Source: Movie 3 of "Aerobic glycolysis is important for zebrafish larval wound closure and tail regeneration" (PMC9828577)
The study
The authors cut the tail fin fold or the tail of zebrafish at 2 days post fertilisation, follow lactate with a genetically encoded sensor, and test how chemical inhibitors of metabolism affect the wound and later regrowth.

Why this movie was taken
It is the vehicle control (1% DMSO) for a companion movie of a fish treated with GNE-140, an inhibitor of lactate dehydrogenase dissolved in DMSO. The distal fin fold is cut with a scalpel just beyond the tip of the notochord, removing only fin fold tissue. Single panel, transmitted light, no fluorescent marker; the tail points right, with the cut edge at the right, and the black marks are pigment. The related still images use wild-type fish; the genotype is not stated for the movie. Stills were taken every 2 s over 12 min and play in 9 s. The exact delay between cutting and the first frame is not stated. No clock or scale bar is shown.

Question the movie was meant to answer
What happens to the shape and width of the cut fin edge in the first minutes after amputation in vehicle alone, and how fast?

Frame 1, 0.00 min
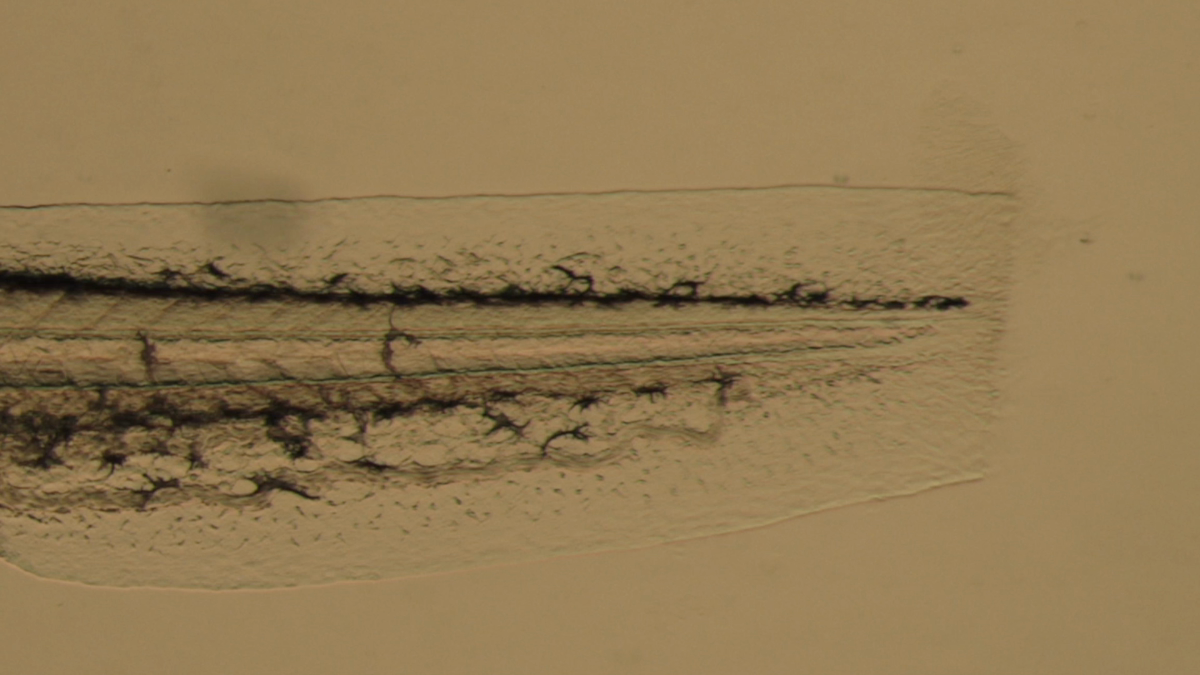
The tail fin fold of this 2-day larva is a thin double sheet of epidermis, each side two cells thick, around a collagenous core stiffened by actinotrichia, the fine fibres that run toward the margin. It surrounds the trunk axis: the notochord flanked by muscle segments, whose slanted boundaries show in the close-up, with branched melanophores lying along the dorsal and ventral stripes and over the caudal vessel region. Intact epidermis separates salty body fluid from dilute fresh water. In other work on larval fins, cutting it exposes the tissue to hypotonic water and triggers, within minutes, epithelial movement toward the wound and actomyosin contraction at its edge, which together help to close the gap between the two sheets. This fish tests whether that early response proceeds in DMSO alone, as the baseline for blocking lactate dehydrogenase.

The wound still looks open and barely remodelled. The scalpel has left a nearly straight, slightly oblique edge just past the notochord tip, and the fin keeps its full width there, with sharp dorsal and ventral corners. No thickened rim or gathered tissue is evident, although fine texture, probably actinotrichia and epidermal folds, reaches the edge. The delay since cutting is unknown, so some response may already have begun.

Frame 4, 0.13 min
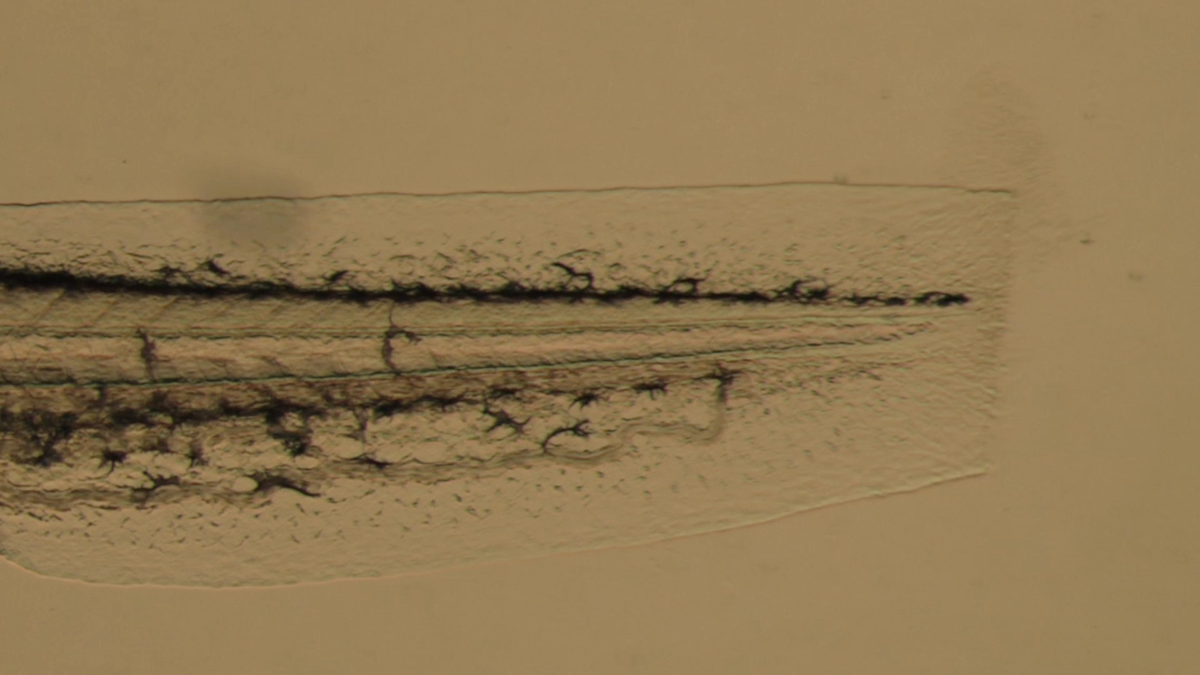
The wound epidermis may already be drawing in its edge, but over 8 seconds the change is at the limit of what can be seen. The whole tail shifts dorsally, probably by settling or drift, yet the ventral corner moves clearly farther than the trunk and the dorsal corner slightly less, so the corners come just under 1% closer. The margin otherwise stays straight, no rim has gathered, and the melanophores keep their branched shapes, with no sign of pigment redistribution.

Such an early start would be plausible. In other work on larval tail fins, basal cells begin to migrate and the superficial layer to contract within seconds of injury (PMC7721437), and an unknown part of that time had passed before this recording began. Calcium and osmotic signals would be invisible here without a reporter. A faint, finely ribbed patch beside the dorsal corner drifts away from the fin. It could be material released from the cut or loose debris in the medium, and transmitted light cannot distinguish the two.

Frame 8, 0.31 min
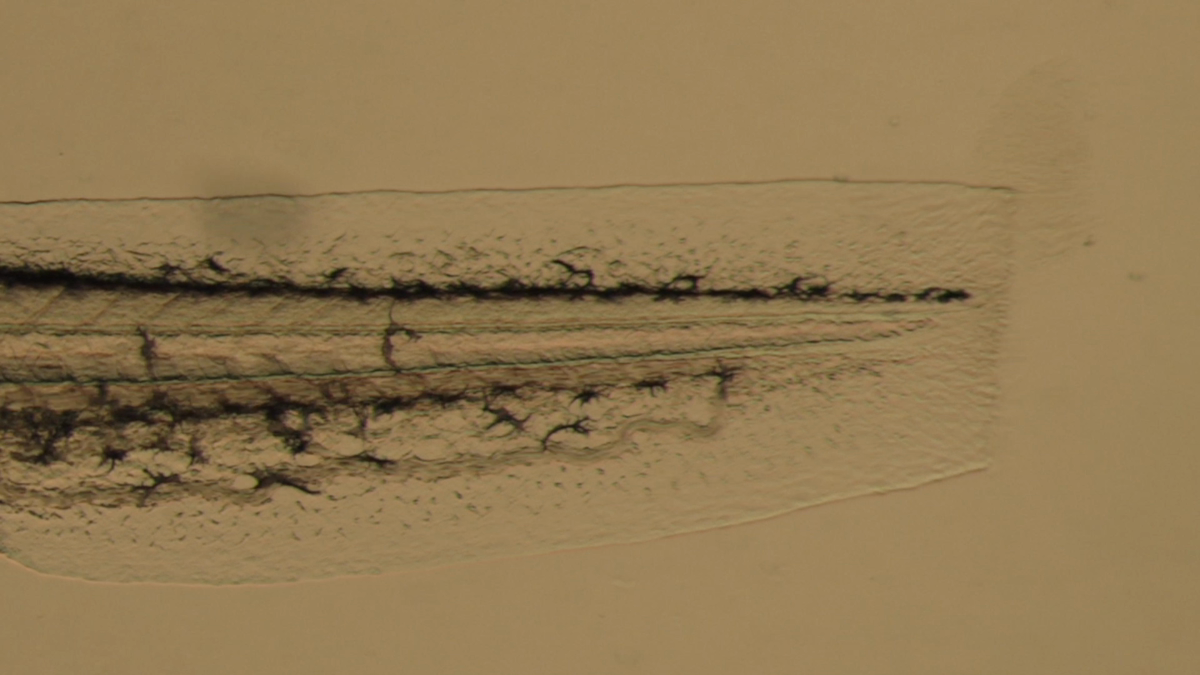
The wound epidermis is probably already shortening the cut edge, though only slightly. Eighteen seconds into the recording the corners are about 1.5% closer than at the start: as the tail drifts dorsally, the ventral corner travels about one and a half times as far as the trunk near the fin tip, while the dorsal corner lags a little. A rigid shift would move both equally. The edge remains nearly straight between two sharp corners. Fine ripples just inside the dorsal part of the edge look a little crisper, but a small focus change would look the same, so they do not yet show buckling under tension.

The ribbed patch keeps moving away from the dorsal corner, while nearby specks barely move. It is not blood escaping: the pale loop below the notochord tip, the end of the caudal vessels, lies well inside the cut, and red cells keep streaming through it. Cell debris or tissue shed from the fin remains possible, but neither is shown to come from the wound.

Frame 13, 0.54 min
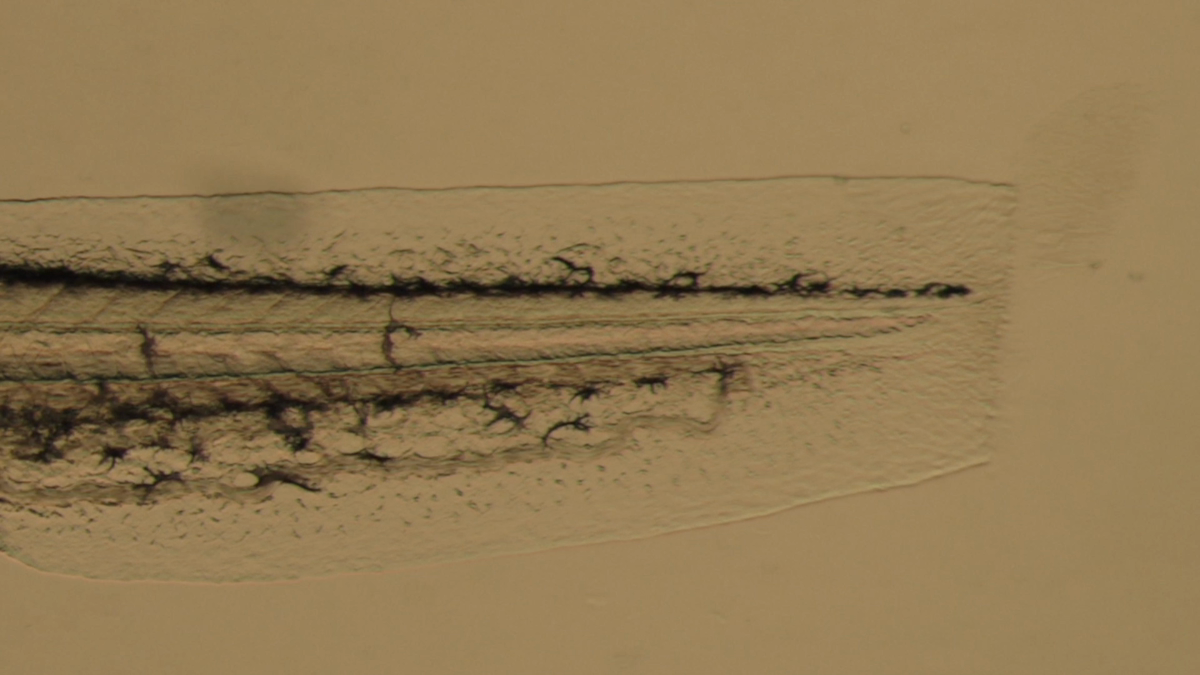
The wound epidermis keeps drawing in its edge slowly and steadily. About half a minute into the recording the corners are roughly 2.5% closer than at the start, at about 4% of the original width per minute, although both corners stay sharp and no thickened rim has formed. The tail also pivots gently dorsally, with the fin tip moving more than the trunk nearer the body, but pivoting would carry both corners together. Instead the ventral corner outruns the trunk and the dorsal corner falls slightly behind it, while the fin farther toward the body keeps its width. The ripples inside the edge have not developed further, so the sheet still takes up this shortening without obvious pleats.

Actomyosin tension at the margin is the likely cause, although it is invisible here without a reporter. The ribbed patch has moved farther beyond the fin as one bounded body, with no visible stream linking it to the cut. That fits a drifting sheet or piece of debris better than continuous leakage.

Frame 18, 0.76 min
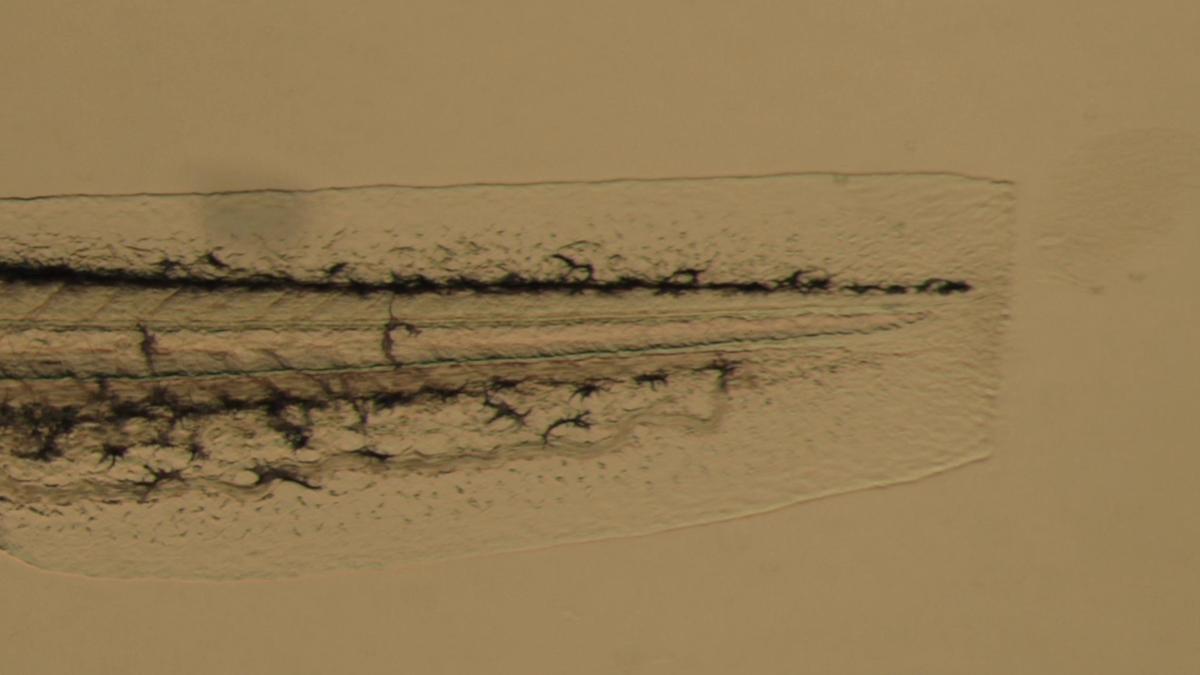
The wound epidermis continues to draw in its edge at about the same slow pace. The corners come about another 1% closer, for a total of roughly 3%. As the tail shifts slightly dorsally, the dorsal corner lags a little behind the fin margin next to it and the ventral corner moves clearly farther than the trunk. Ripples near the cut look more distinct, especially inside the ventral corner, as expected if the sheet is beginning to buckle, although a change in focus could sharpen them.

The likely cause is early actomyosin pull along the wound margin, bending the flexible fin corners inward before the stiffer trunk region yields. No thickened rim has formed, and the edge remains nearly straight, so any shortening is far from closing the wound. The ribbed patch continues to drift away from the fin.

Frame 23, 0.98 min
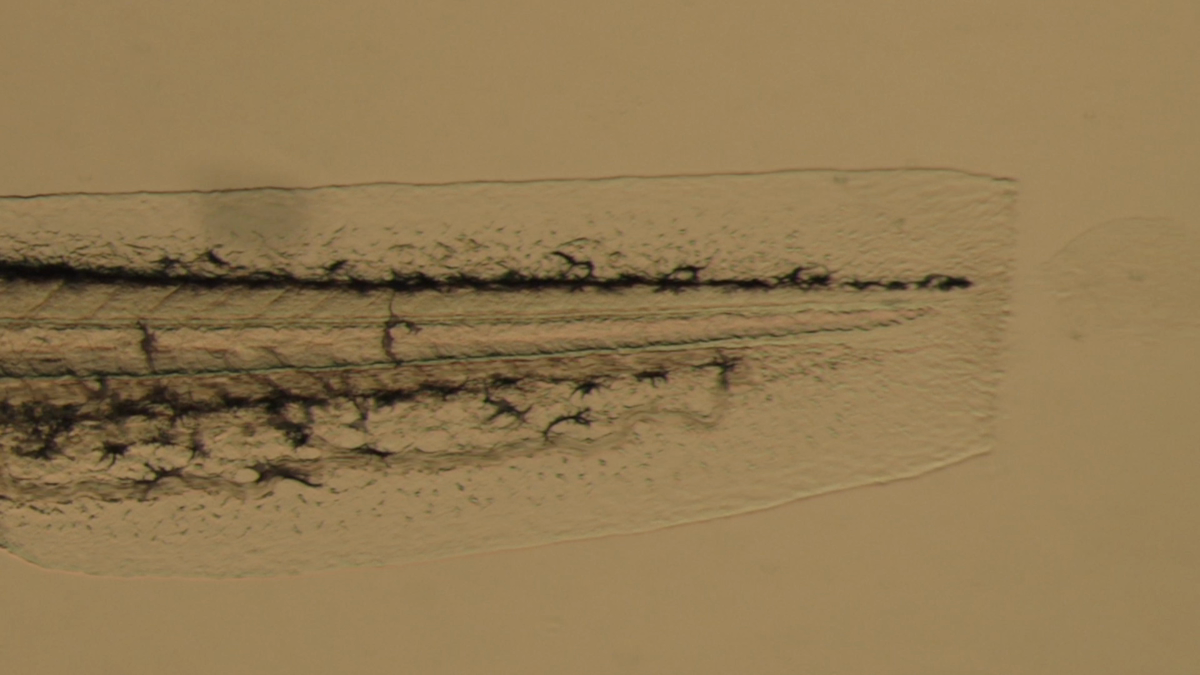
The wound epidermis keeps drawing in its cut edge, slowly but steadily. As the tail drifts slightly dorsally, the dorsal corner again lags behind the fin margin beside it, so this margin now dips a little more steeply toward the cut, and the ventral corner rises faster than the trunk. The corners are roughly another 1% closer, about 4% in all after one minute. One such step alone would be marginal, but an even trend in the same direction rules out simple pivoting. Short, fine wrinkles line the middle of the edge. They could be epidermis buckling as the margin shortens, probably under actomyosin pull, although focus could also alter them. No thickened rim has gathered, and the notochord tip keeps about the same distance from the edge.

The ribbed patch now turns and drifts ventrally, parallel to the cut, along with a nearby speck, which fits an object carried by a water current better than a jet from the wound.

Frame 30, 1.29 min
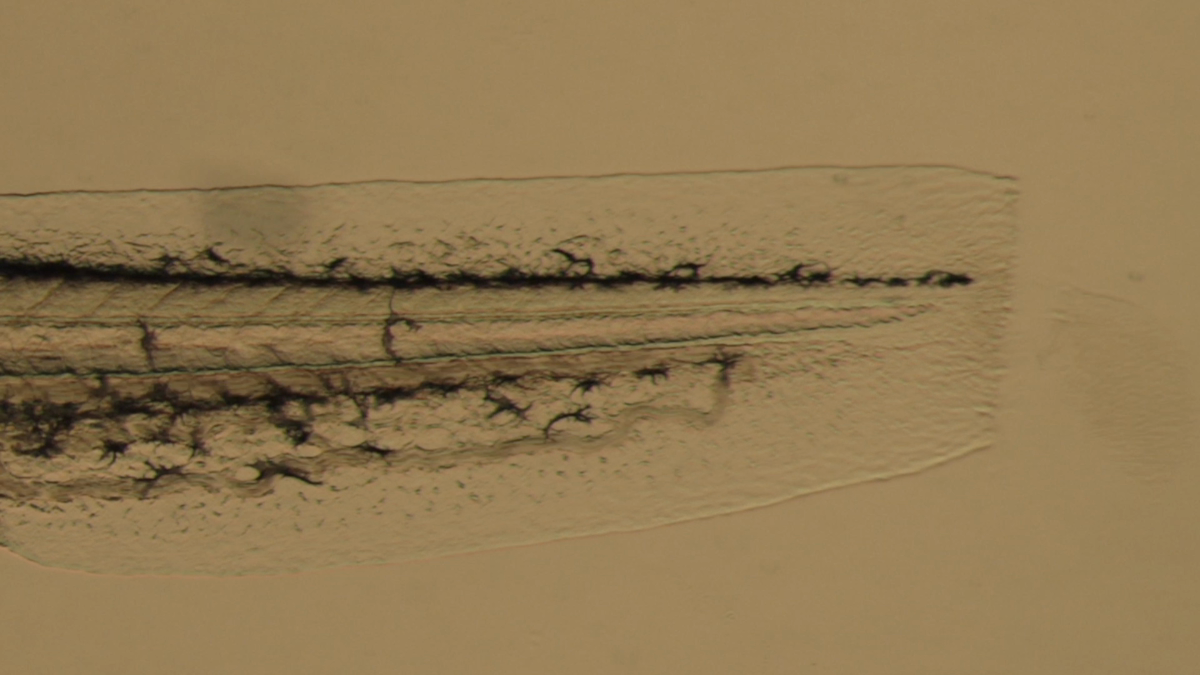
The wound epidermis is now drawing in its cut edge a little faster. The trunk and dorsal pigment stripe shift slightly dorsally, but the dorsal corner barely follows while the ventral corner moves about twice as far as the trunk. Relative to the trunk, both corners are therefore moving toward the midline, which a rigid shift of the tail cannot produce. They end about 2% closer, for a total of roughly 6%, at about 5% of the original width per minute. Ripples inside both corners are clearer, as expected if the sheet buckles while its margin shortens.

Actomyosin pulling along the wound margin is the probable cause, though myosin is not visible here. The notochord tip stays about as far from the edge, so the fin is narrowing at the cut without measurably shortening along the body axis. No thick rim has formed. The ribbed patch continues ventrally past the cut, still consistent with a water current.

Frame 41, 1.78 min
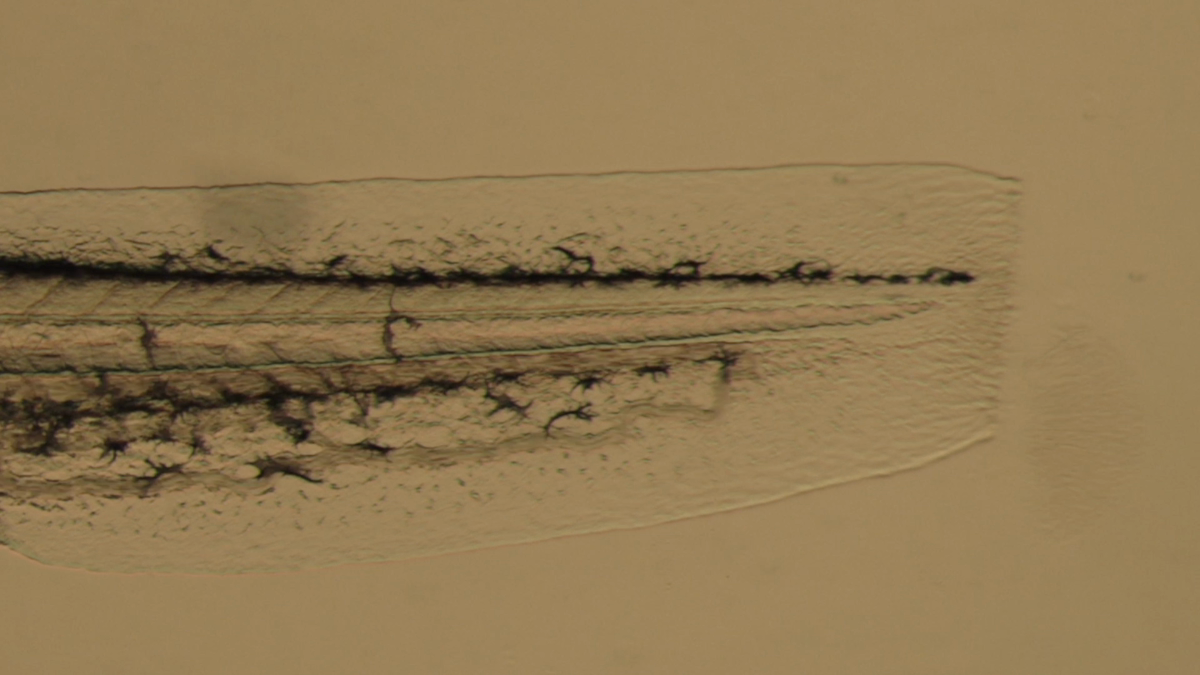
The wound epidermis is clearly drawing in its cut edge now. The trunk drifts slightly dorsally, yet the dorsal corner shifts slightly ventrally and the ventral corner rises about three times as far as the trunk. The corners are another 3–4% closer, about 9% in all, and the rate has risen to about 7% of the original width per minute. Relative to the trunk, both sides move inward, but the ventral corner moves about twice as far as the dorsal one.

Narrowing is concentrated near the wound: the dorsal fin margin bends inward only over its last stretch, while the fin farther toward the body keeps its width. Wrinkles running roughly along the body axis have deepened inside both corners and along the edge, as expected if the sheet buckles as its margin shortens from dorsal to ventral. An actomyosin purse-string along the edge is the probable driver, though contraction of epidermis just behind it would look similar. No thick rim is evident, and the edge has not retreated toward the notochord.

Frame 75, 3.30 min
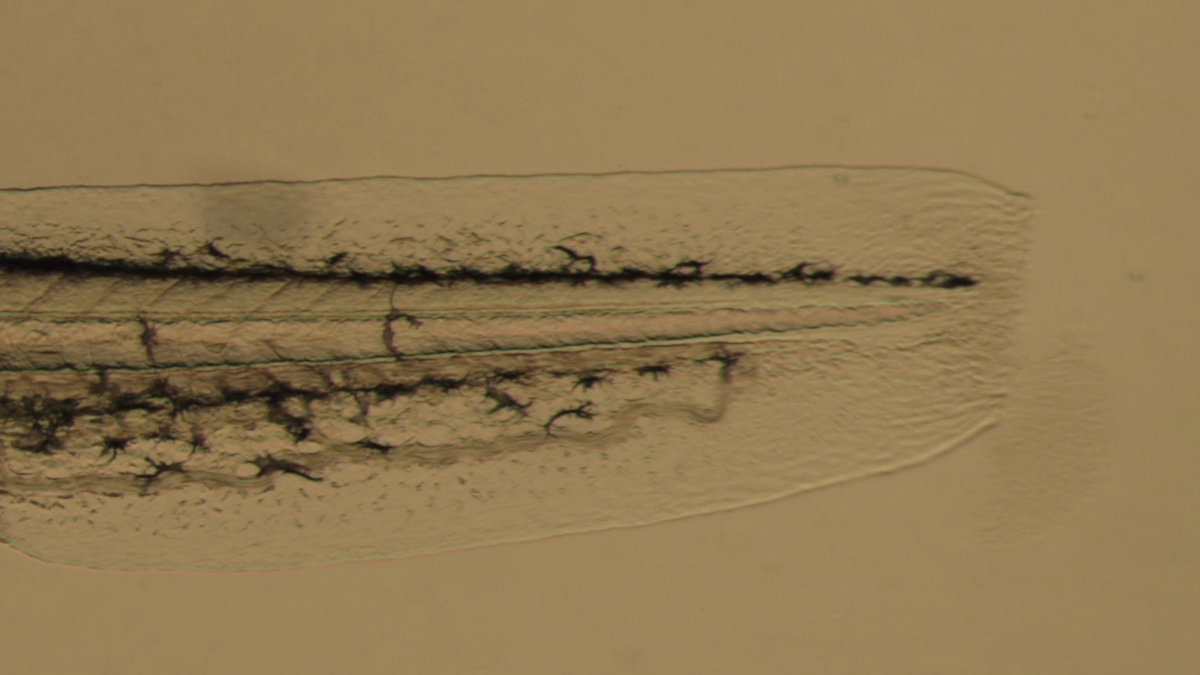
The wound epidermis keeps drawing in its cut edge at a fairly steady pace. The corners are about 11–12% closer than at 1.78 min, bringing the total narrowing to roughly 20%, and the rate, between 6 and 7% per minute, nearly matches the previous step. Both corners move toward the midline while the trunk around the vessel loop stays almost still. The dorsal corner has caught up and now contributes about as much as the ventral one, or slightly more, even allowing for a slight ventral bend of the trunk tip.

Lengthwise wrinkles have deepened along the edge and gathered into pleats near the ventral corner, and both fin margins curve inward farther from the wound. The shortening margin is thus probably folding the attached sheet and dragging more distant fin with it, as expected from sustained actomyosin tension. The dorsal part of the edge has shifted away from the body, also relative to the last melanophores, so the edge is not retreating toward the notochord. The distal fin may be stretching lengthwise as it narrows, although tail flexing or flattening pleats could contribute.

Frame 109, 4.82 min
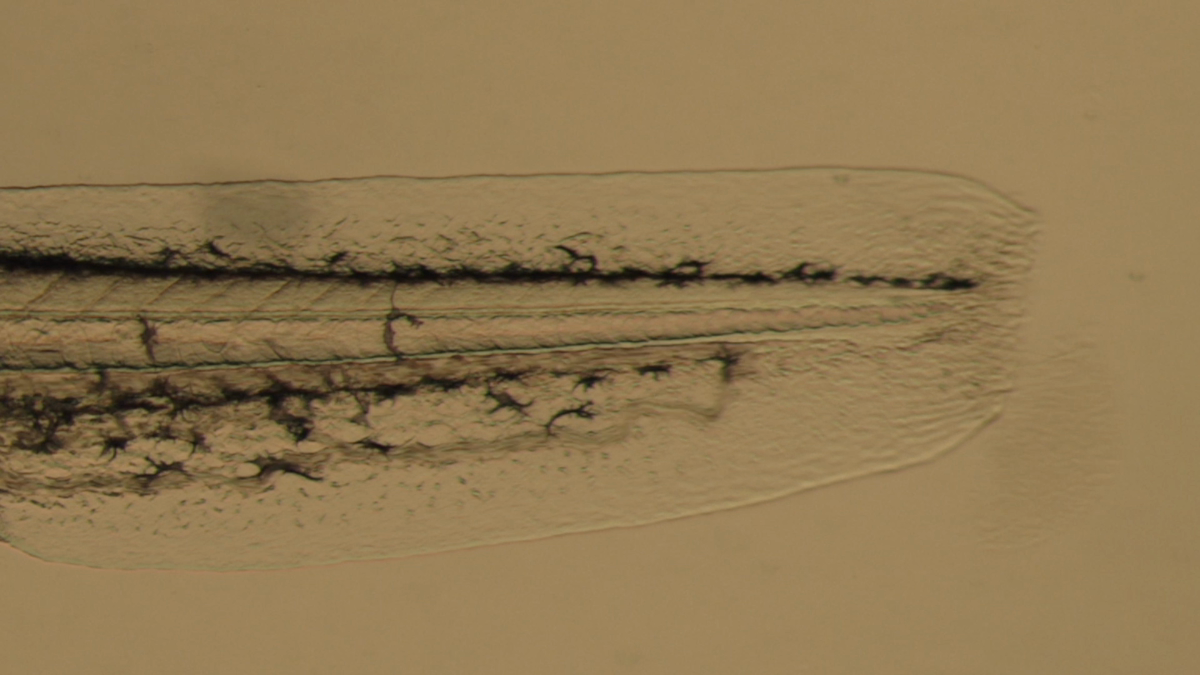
The wound epidermis keeps drawing in its cut edge, slightly more slowly. The corners come about 10% closer than at 3.30 min, for a total narrowing of nearly 30%; relative to the original width, the rate is about 5% per minute, against 6 to 7% before. The dorsal corner now moves farther than the ventral one, even allowing for a slight ventral shift of the trunk tip, and both distal fin margins have become more rounded. Pleats deepen inside both corners, so sustained actomyosin tension along or just behind the margin remains the likely driver, working against an increasingly folded sheet.

The edge also moves very slightly away from the last dorsal melanophores, which nearly keep their place along the body axis. This modestly favours distal fin lengthening over whole-tail flexing, though unfolding tissue could contribute.

Red cells keep streaming through the caudal vessel loop without interruption, so the contraction at the fin edge has not disturbed blood flow and no leak is visible.

